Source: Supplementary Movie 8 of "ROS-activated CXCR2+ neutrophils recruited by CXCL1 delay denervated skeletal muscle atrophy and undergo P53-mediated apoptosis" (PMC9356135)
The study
The authors cut out a 0.5 cm piece of the sciatic nerve in one hind leg of mice, so the gastrocnemius muscle loses its nerve supply without being directly injured. They ask whether neutrophils are present in this muscle and what they do there.

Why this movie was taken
It is one of a series (Movies 1 to 8) of the gastrocnemius in living, isoflurane-anaesthetised mice at different times after denervation. This one is labelled Den-14d, 14 days after denervation. The mice are probably wild-type C57BL/6, but this is not stated for the movie. Spinning-disk confocal intravital microscopy, single panel. Red: anti-PECAM-1, blood vessel walls. Blue: anti-Ly6G, neutrophils. A fixed yellow arrow is drawn on the frames; its meaning is not stated for the movie (in the related still figure, large yellow arrows mark blood vessels). Scale bar 20 µm. No clock is printed; frame interval and duration are not given.

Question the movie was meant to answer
Are Ly6G-labelled cells seen in or around the muscle vessels at this time after denervation, and if so, how do they behave?

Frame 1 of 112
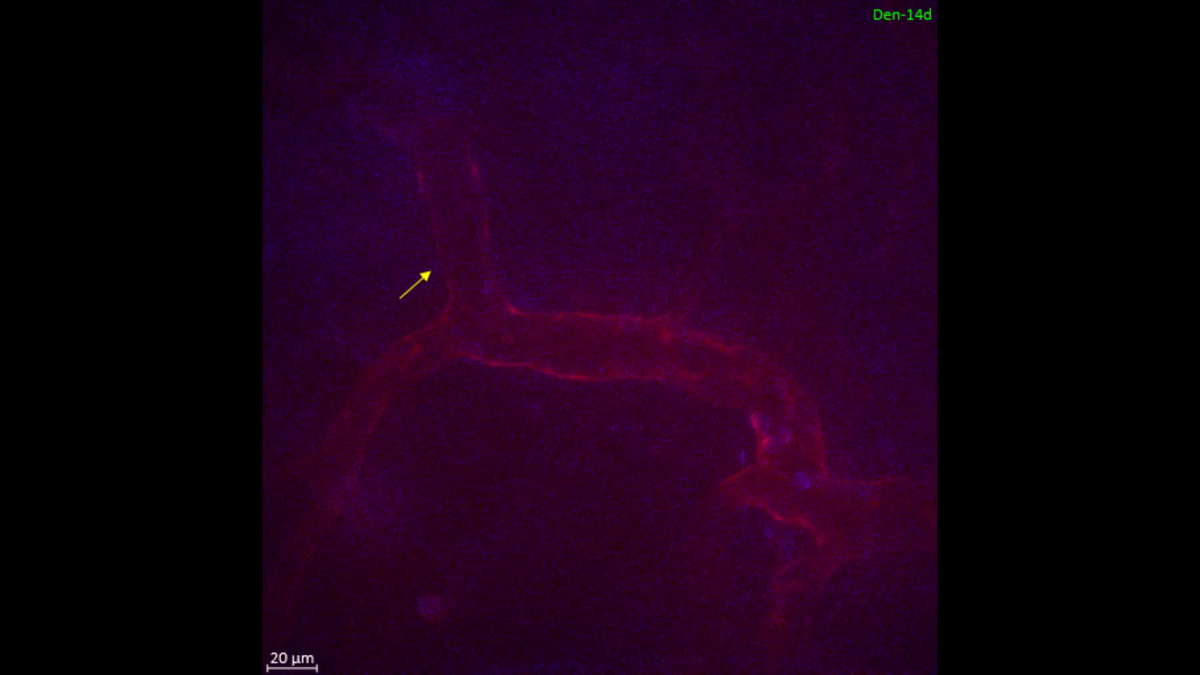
The system is the microcirculation of a living gastrocnemius muscle that lost its sciatic nerve supply 14 days earlier. Anti-PECAM-1 marks the endothelium, concentrated where the lining cells meet, and shows a branching vessel with continuous walls and a lumen roughly 20 µm wide. That width and the irregular branching suggest a venule, though flow direction would be needed to confirm it. In other tissues, venules are where neutrophils slow, roll on selectins, arrest through integrins and cross the endothelium when it is activated. Denervated fibres atrophy without being cut or crushed, so the question is whether this muscle sends signals strong enough to recruit neutrophils.

At this moment Ly6G signal is sparse. The branch beside the arrow holds one faint, cell-sized signal against its wall just above the confluence, and another lies near its upstream end. A few clearer rounded bodies of about neutrophil size lie at the far bend and junction, seemingly in the lumen or against the wall, with smaller specks just outside it. Another rounded body sits alone in the tissue, away from any clearly outlined vessel. Their signal is weak and partly shared with the PECAM-1 channel, so some may be autofluorescent cells or macrophages. One frame cannot separate adherent from passing cells; staying put or moving with the blood will.

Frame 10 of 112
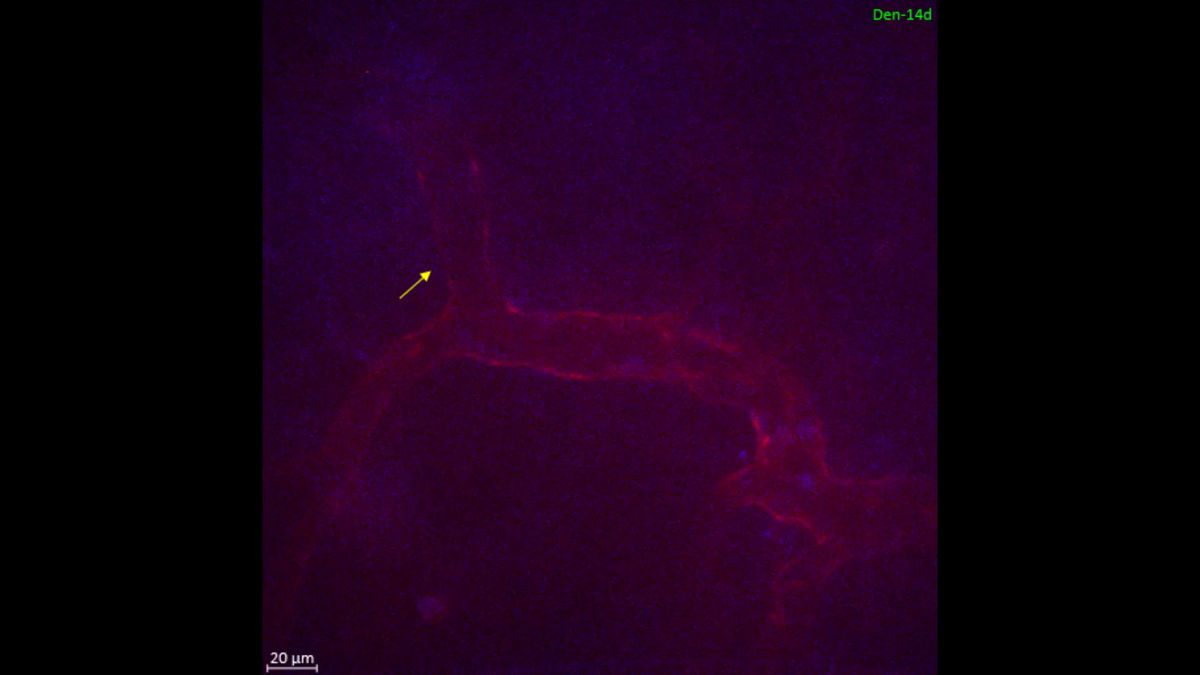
Most of the clear Ly6G-positive bodies at the bend and junction hold their places, which supports cells held against the endothelium rather than carried by the blood. The junction cell shifts by only about 1 µm, and the body along the inner side of the bend also remains. Firm integrin-mediated arrest or very slow crawling would fit, but so would cells lying on or just outside the vessel wall.

Other cells travel at the same time. A faint body at the base of the arrowed branch moves about 26 µm past the confluence into the middle segment, and another advances along the middle segment and then settles by its inner wall. Early on, one signal takes a step of about 16 µm through the junction and is lost. A further body arrives near the outer wall of the bend, shifting about 11 µm toward the junction and brightening, so it is probably a newcomer. All of this travel runs from the arrowed branch toward the junction, as expected if blood drains that way. The specks outside the junction and the isolated tissue body stay put, so no emigration is visible.

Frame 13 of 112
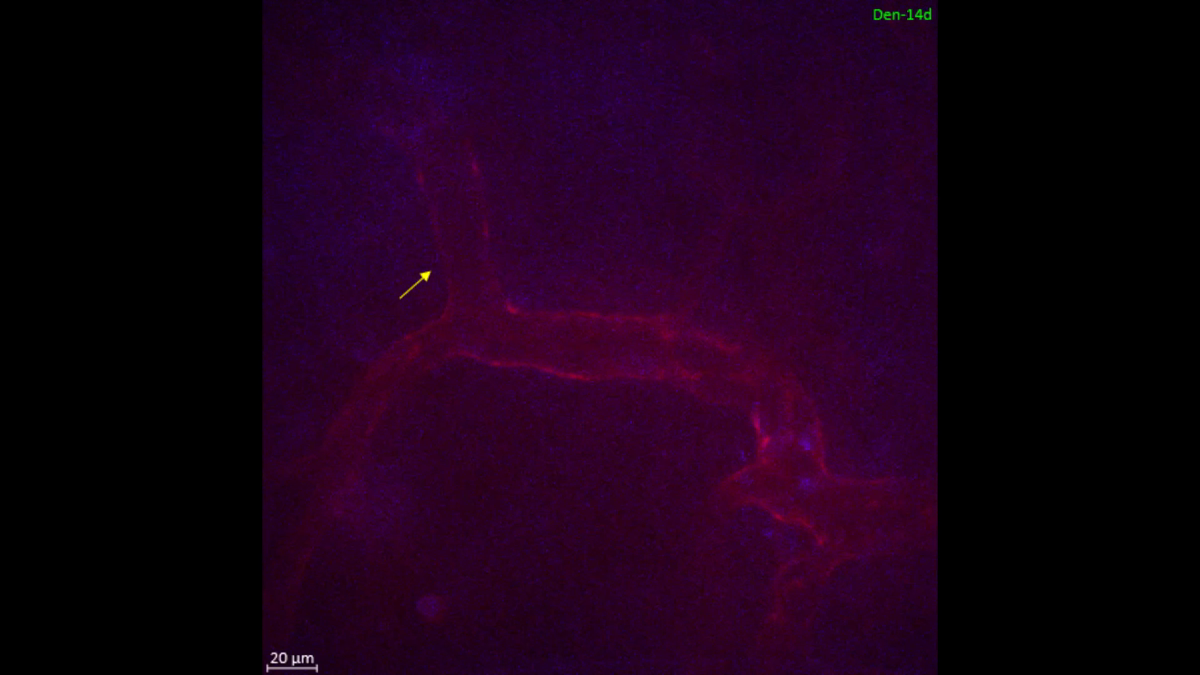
The Ly6G-positive cell near the outer wall of the bend persists and is now brighter, so it is better supported as a real cell held in the vessel. Its signal is centred about 5 µm closer to the junction than before, covered in two similar small steps, while the cell in the junction stays where it was. Movement of one cell beside a fixed neighbour argues against sideways tissue drift and would fit slow crawling along the endothelium, probably on integrins. It could equally be a change of focus revealing another part of the same cell, so crawling needs continued displacement to be accepted.

Upstream, a faint cell-sized Ly6G signal near the far end of the arrowed branch moves about 12 µm into it, a possible new entry that needs to be followed. The cell that had passed the confluence advances a further 12 µm or so and is then lost. The specks outside the wall and the solitary tissue body remain in place, and no cell is seen crossing the wall.

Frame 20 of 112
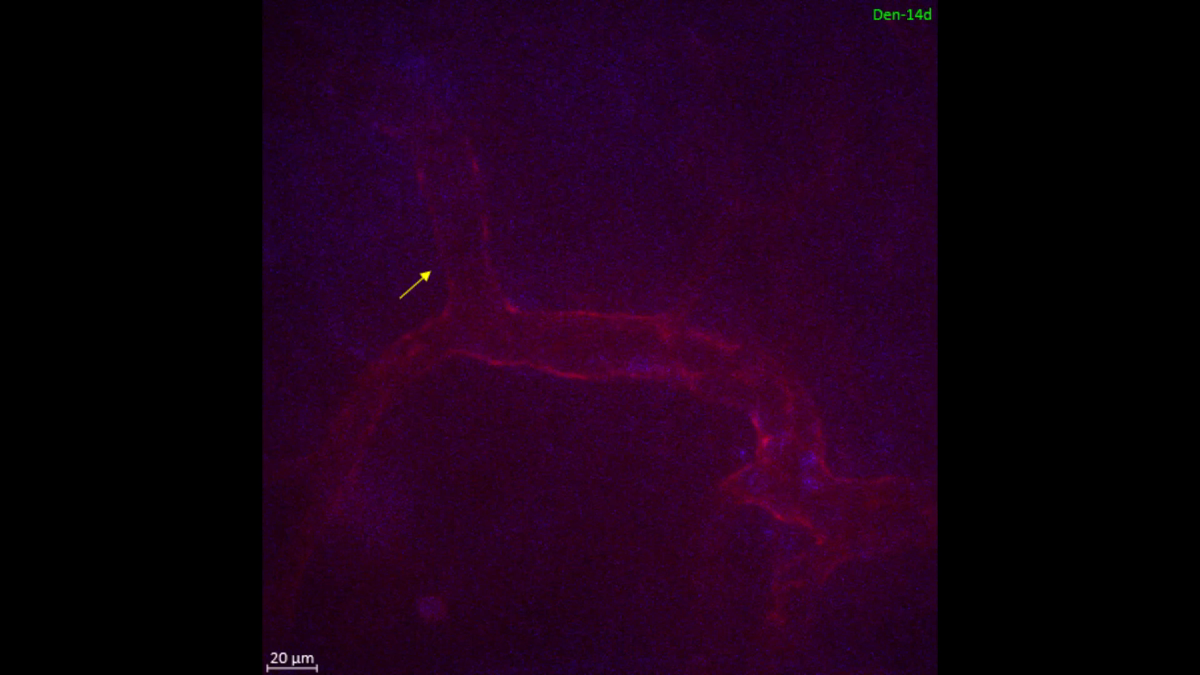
The Ly6G-positive cell near the outer wall of the bend keeps advancing toward the junction, which now favours slow crawling along the endothelium over a change of focus. It creeps about 1 µm at first, then speeds up, covering about 6–7 µm in the same direction as before, while the junction cell stays put; the two now almost touch. Integrin-based crawling is the probable mechanism. Slow motion beside a stationary neighbour is unlike free flow, but without a frame interval no speed can be given.

In the middle segment, the cell by the inner wall stays nearly still while a second Ly6G signal comes up behind it, moving about 16 µm to reach the same place. Two cells at different speeds on one stretch of wall suggest differing grip on the endothelium.

The faint cell in the arrowed branch also moves on, about 27 µm farther down its lumen in steps that lengthen late in the interval. This branch therefore probably feeds the segment. The specks and the solitary tissue body have not moved, and no cell crosses the wall.

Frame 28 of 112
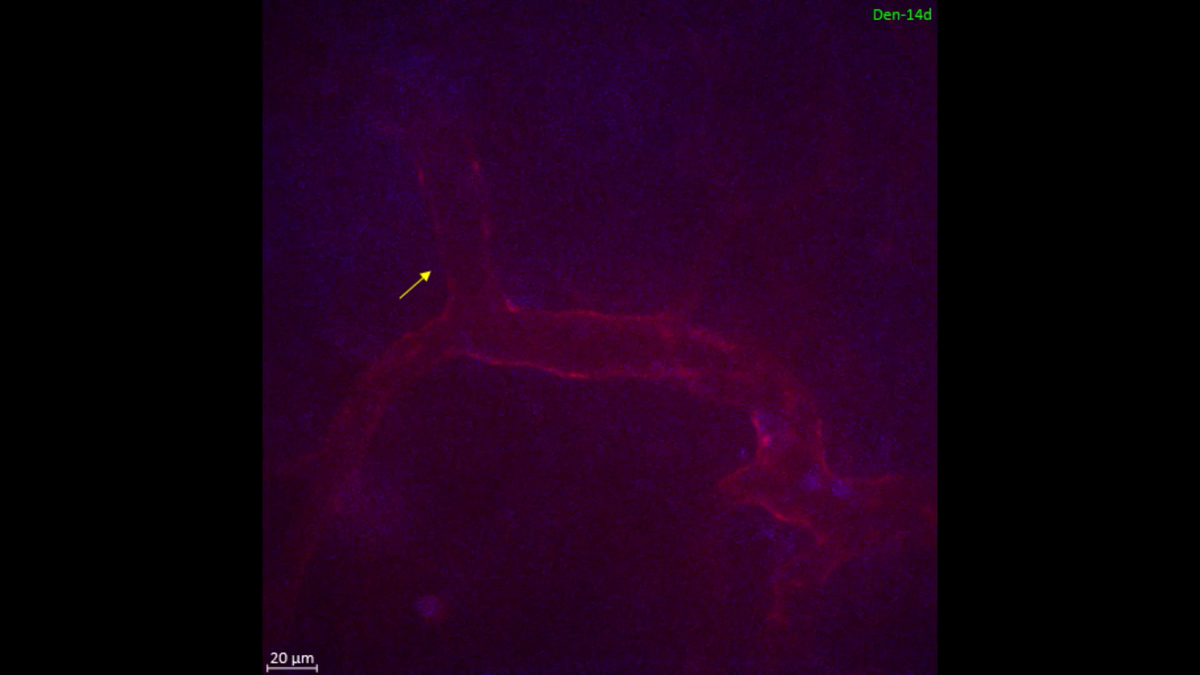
One of the two Ly6G-positive cells at the junction now lies about 13 µm farther on, in the mouth of the side branch, while another occupies the junction. Before this, the two signals had closed into a single bright spot, then separated late in the interval. The crawling cell may have passed its arrested neighbour, or it may have stopped there as that neighbour moved on; merged signals hide which. Either way, stop-and-go travel inside the vessel outline fits intraluminal crawling, probably integrin-dependent, with adhesions repeatedly formed and released, though slow flow could help push the cells.

Upstream, the faint cell in the arrowed branch appears to complete its run: it passes the arrow in steps of about 15 µm, reaches the confluence, then lies about 30 µm along the middle segment. Such lengthening steps suit rolling or slow flow better than crawling, and they make this branch a tributary. The slower middle-segment cell creeps toward the bend and dims. A Ly6G-positive body is now clearer against the bend's inner wall, but may simply have come into focus. The tissue body stays put, and no cell visibly crosses the endothelium.

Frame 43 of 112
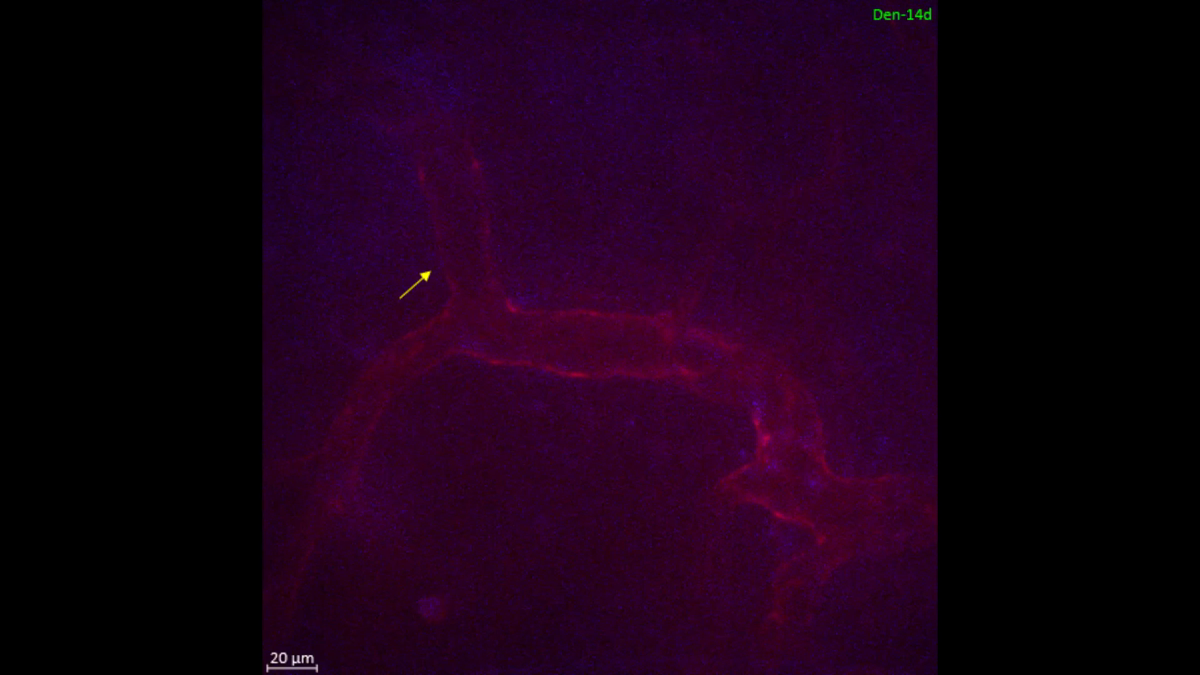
The bend and junction hold Ly6G-positive cells only for a while, with cells turning over rather than accumulating. The cell in the mouth of the side branch creeps roughly 20 µm farther along that branch while its signal fades, so it probably leaves by this outlet. A weaker body still occupies the junction. A new body appears by the outer wall of the bend midway through the interval and persists, where the earlier crawler was first seen. The body first seen at the bend's inner wall does not stay as a distinct cell; another comes down from the middle segment late in the interval and takes its place.

Faster traffic is now plain. One cell appears in the unarrowed upstream branch, enters the confluence and runs down the middle segment in steps of about 25–40 µm; a second follows from the confluence and reaches the start of the bend by the outer wall. Steps this long suit rolling, probably selectin-dependent, or slow flow. Their shared direction supports a venule whose two upstream branches converge. Late in the interval no cell can be followed in the arrowed branch. The tissue body is unchanged, and no cell is seen crossing the wall.

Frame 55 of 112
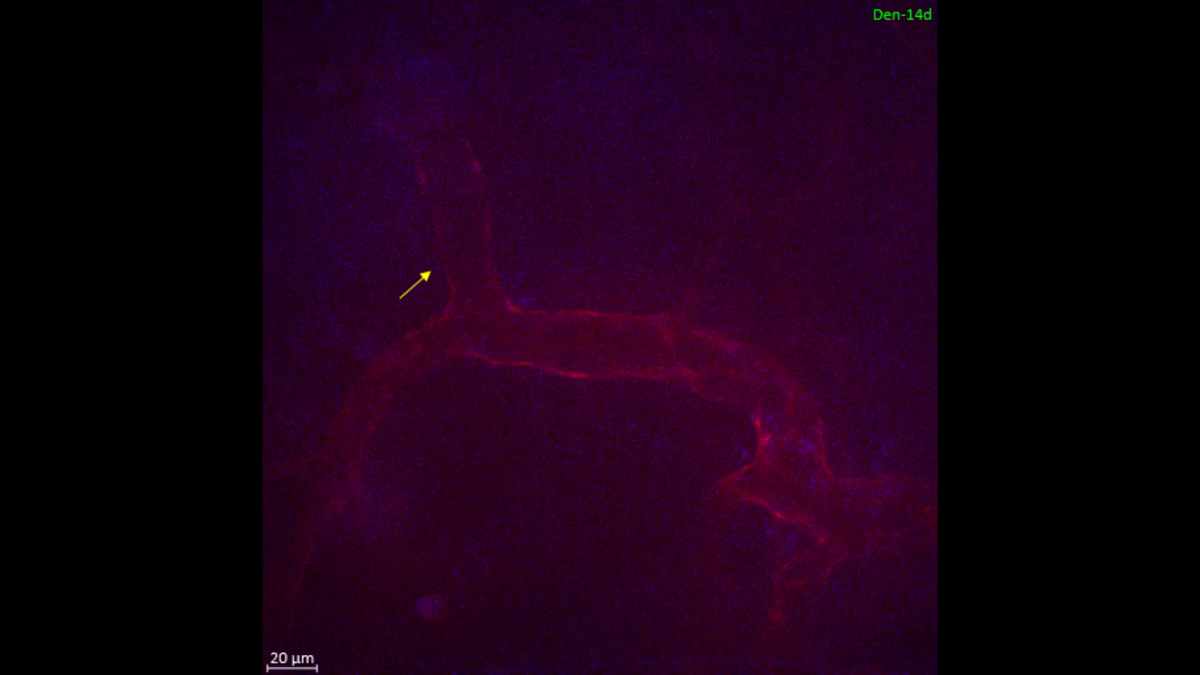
Neutrophils keep running through this venule and pausing at the bend and junction before leaving. Ly6G signal at the bend's inner wall brightens early as the newly arrived cell comes fully into the bend, then is gone as two bodies appear in the junction. That wall cell therefore probably detached or moved on, so its stop was temporary. The cell by the outer wall instead creeps through the junction and into the side-branch mouth, along the path the first crawler took.

Soon after, Ly6G signal shows in the lumen where the two upstream branches meet, then about 35–40 µm along the middle segment, then at the bend. If one cell made this run, rolling or slow flow would suit its long early steps better than crawling, though separate cells could give the same sequence. The direction matches earlier passages and adds support for a venule draining toward the junction.

A later body now lies near the outer wall of the bend, so the site is still visited without clear accumulation. Apart from signal at its mouth, the arrowed branch has no cell that can be followed; the solitary tissue body stays put, and no transmigration is resolved.

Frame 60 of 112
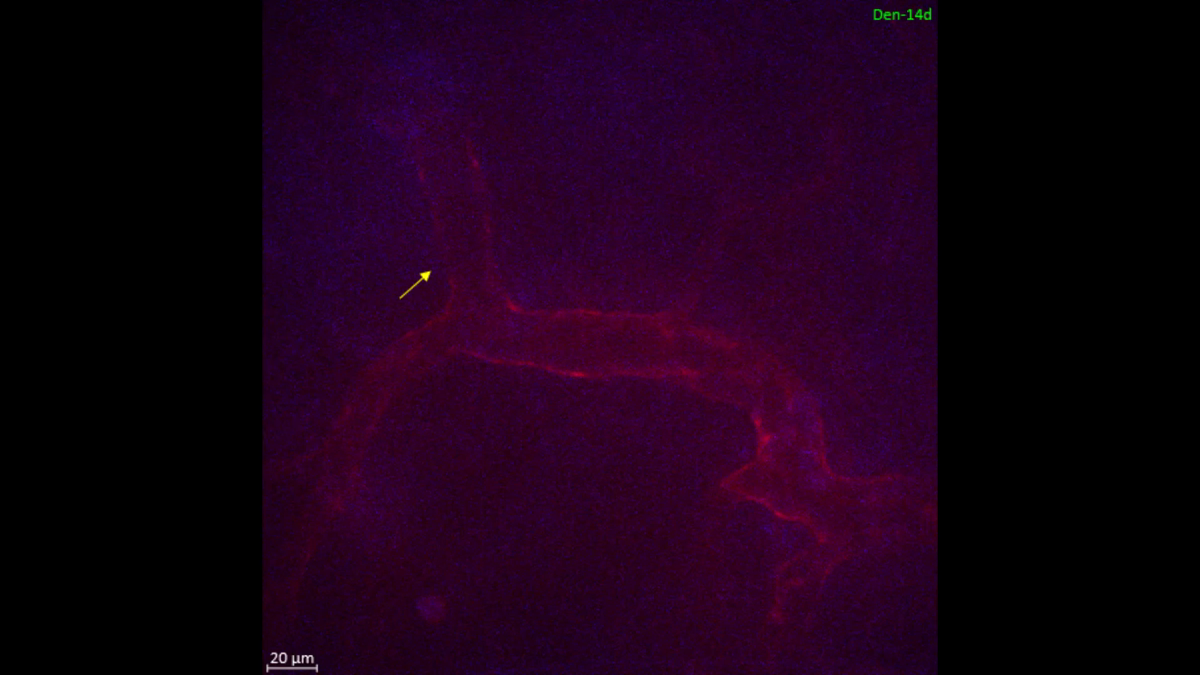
The bend still works as a temporary stopping place for neutrophils: one Ly6G-positive cell stays while another joins it. The body near the outer wall moves only about 4 µm toward the junction early in the interval and then holds, so it is the lower of the two faint bodies now marking the bend. The upper one, nearer the start of the bend, appears during the interval and is probably a new arrival. A possible third against the inner wall is weak and does not persist clearly.

The contrast between a cell that stops after creeping and others that run through suggests adhesion that differs from cell to cell and is reversible, perhaps helped by slower flow around the curve, but neither adhesion molecules nor flow are measured. Local crowding is too slight to call accumulation.

A further signal at the confluence advances about 20 µm into the middle segment late in the interval, so arrivals continue. The diffuse Ly6G haze at the upstream end of the arrowed branch resolves into no cell. The solitary tissue body stays put, and no neutrophil is seen crossing the endothelium.

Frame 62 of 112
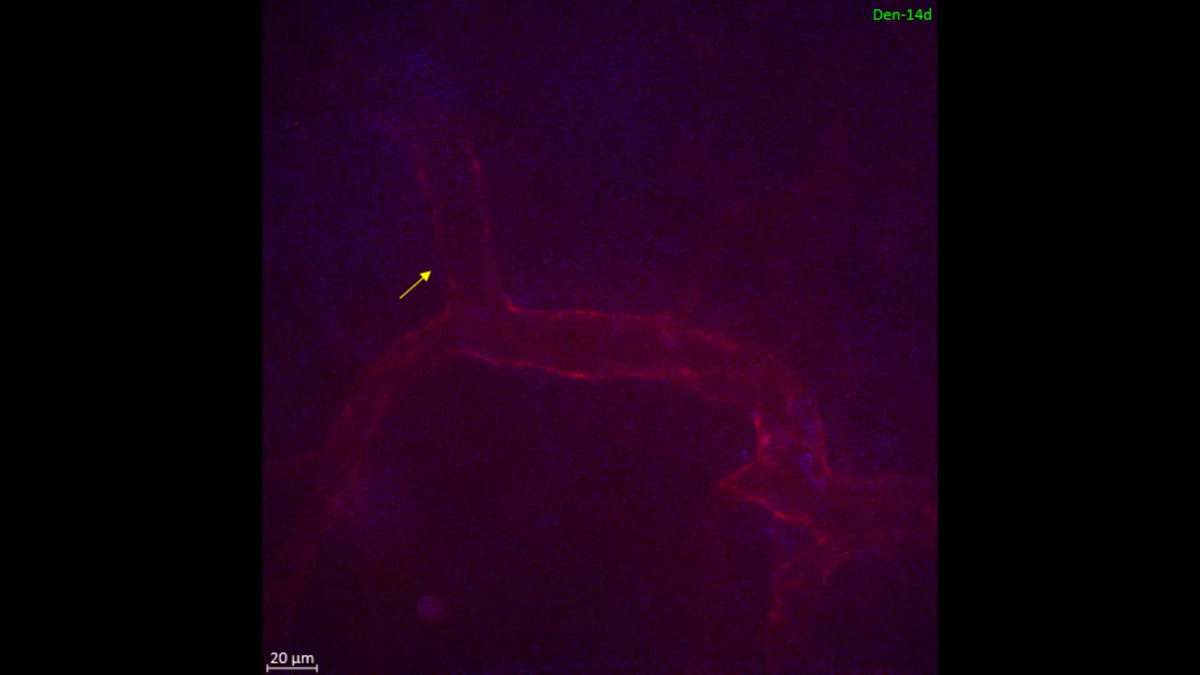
The neutrophils at the bend change little over these two frames, which suggests at least one is held there for now rather than swept through. The lower Ly6G-positive body, near the outer wall just above the junction, keeps roughly the same place, within a few micrometres, and is more distinct. The upstream body is still visible but weaker, so it may be leaving focus rather than the site. Reversible adhesion to the endothelium remains the likely reason for these stops, though two frames are too few to separate arrest from very slow crawling.

At the upstream end of the arrowed branch, the Ly6G haze thins without any cell-sized body emerging along the branch. It could be an out-of-focus cell moving away or only background fluctuation, so it is not evidence of delivery through this branch. The speck outside the bend's inner wall is sharper again, as it has been before, and does not show emigration. The solitary tissue body has not moved.

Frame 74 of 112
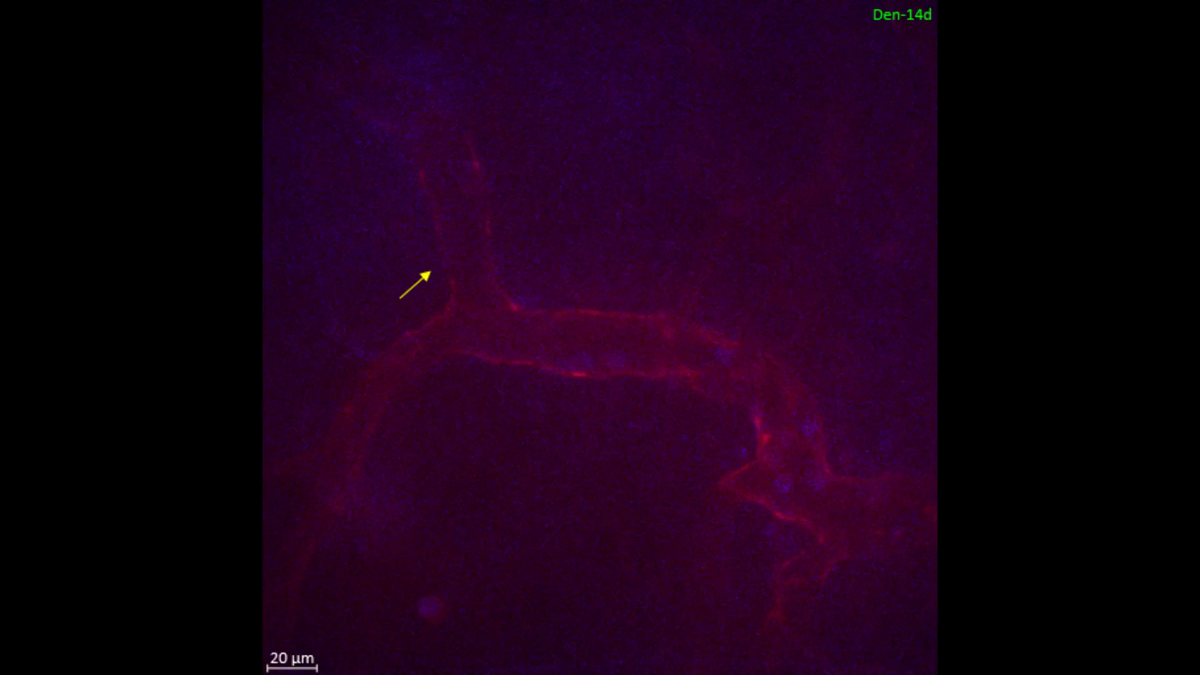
Neutrophil traffic through this venule rises: about six Ly6G-positive bodies now lie between the middle segment and the junction, the most seen so far. Ly6G signal appears in the unarrowed upstream branch, then at the confluence, suggesting that this branch delivers at least some of the cells. Two bodies at or just past the confluence are followed by two farther along the segment, then one near the bend and others beside the inner wall. If these are the same cells, the leading one advances roughly 15–40 µm per step, while the trailing one makes a similar run and then almost stops beside the inner wall. Such uneven progress is more like rolling, probably selectin-dependent, or slow flow than crawling.

The cell that had been held near the outer wall of the bend releases and moves nearly 30 µm out along the side branch, and other bodies take its place at the bend and junction, so cells are exchanging as well as pausing. The crowding could reflect a pulse of arrivals rather than stronger adhesion. No cell can be followed along the arrowed branch in this interval, the tissue body stays put, and no cell is seen crossing the endothelium.

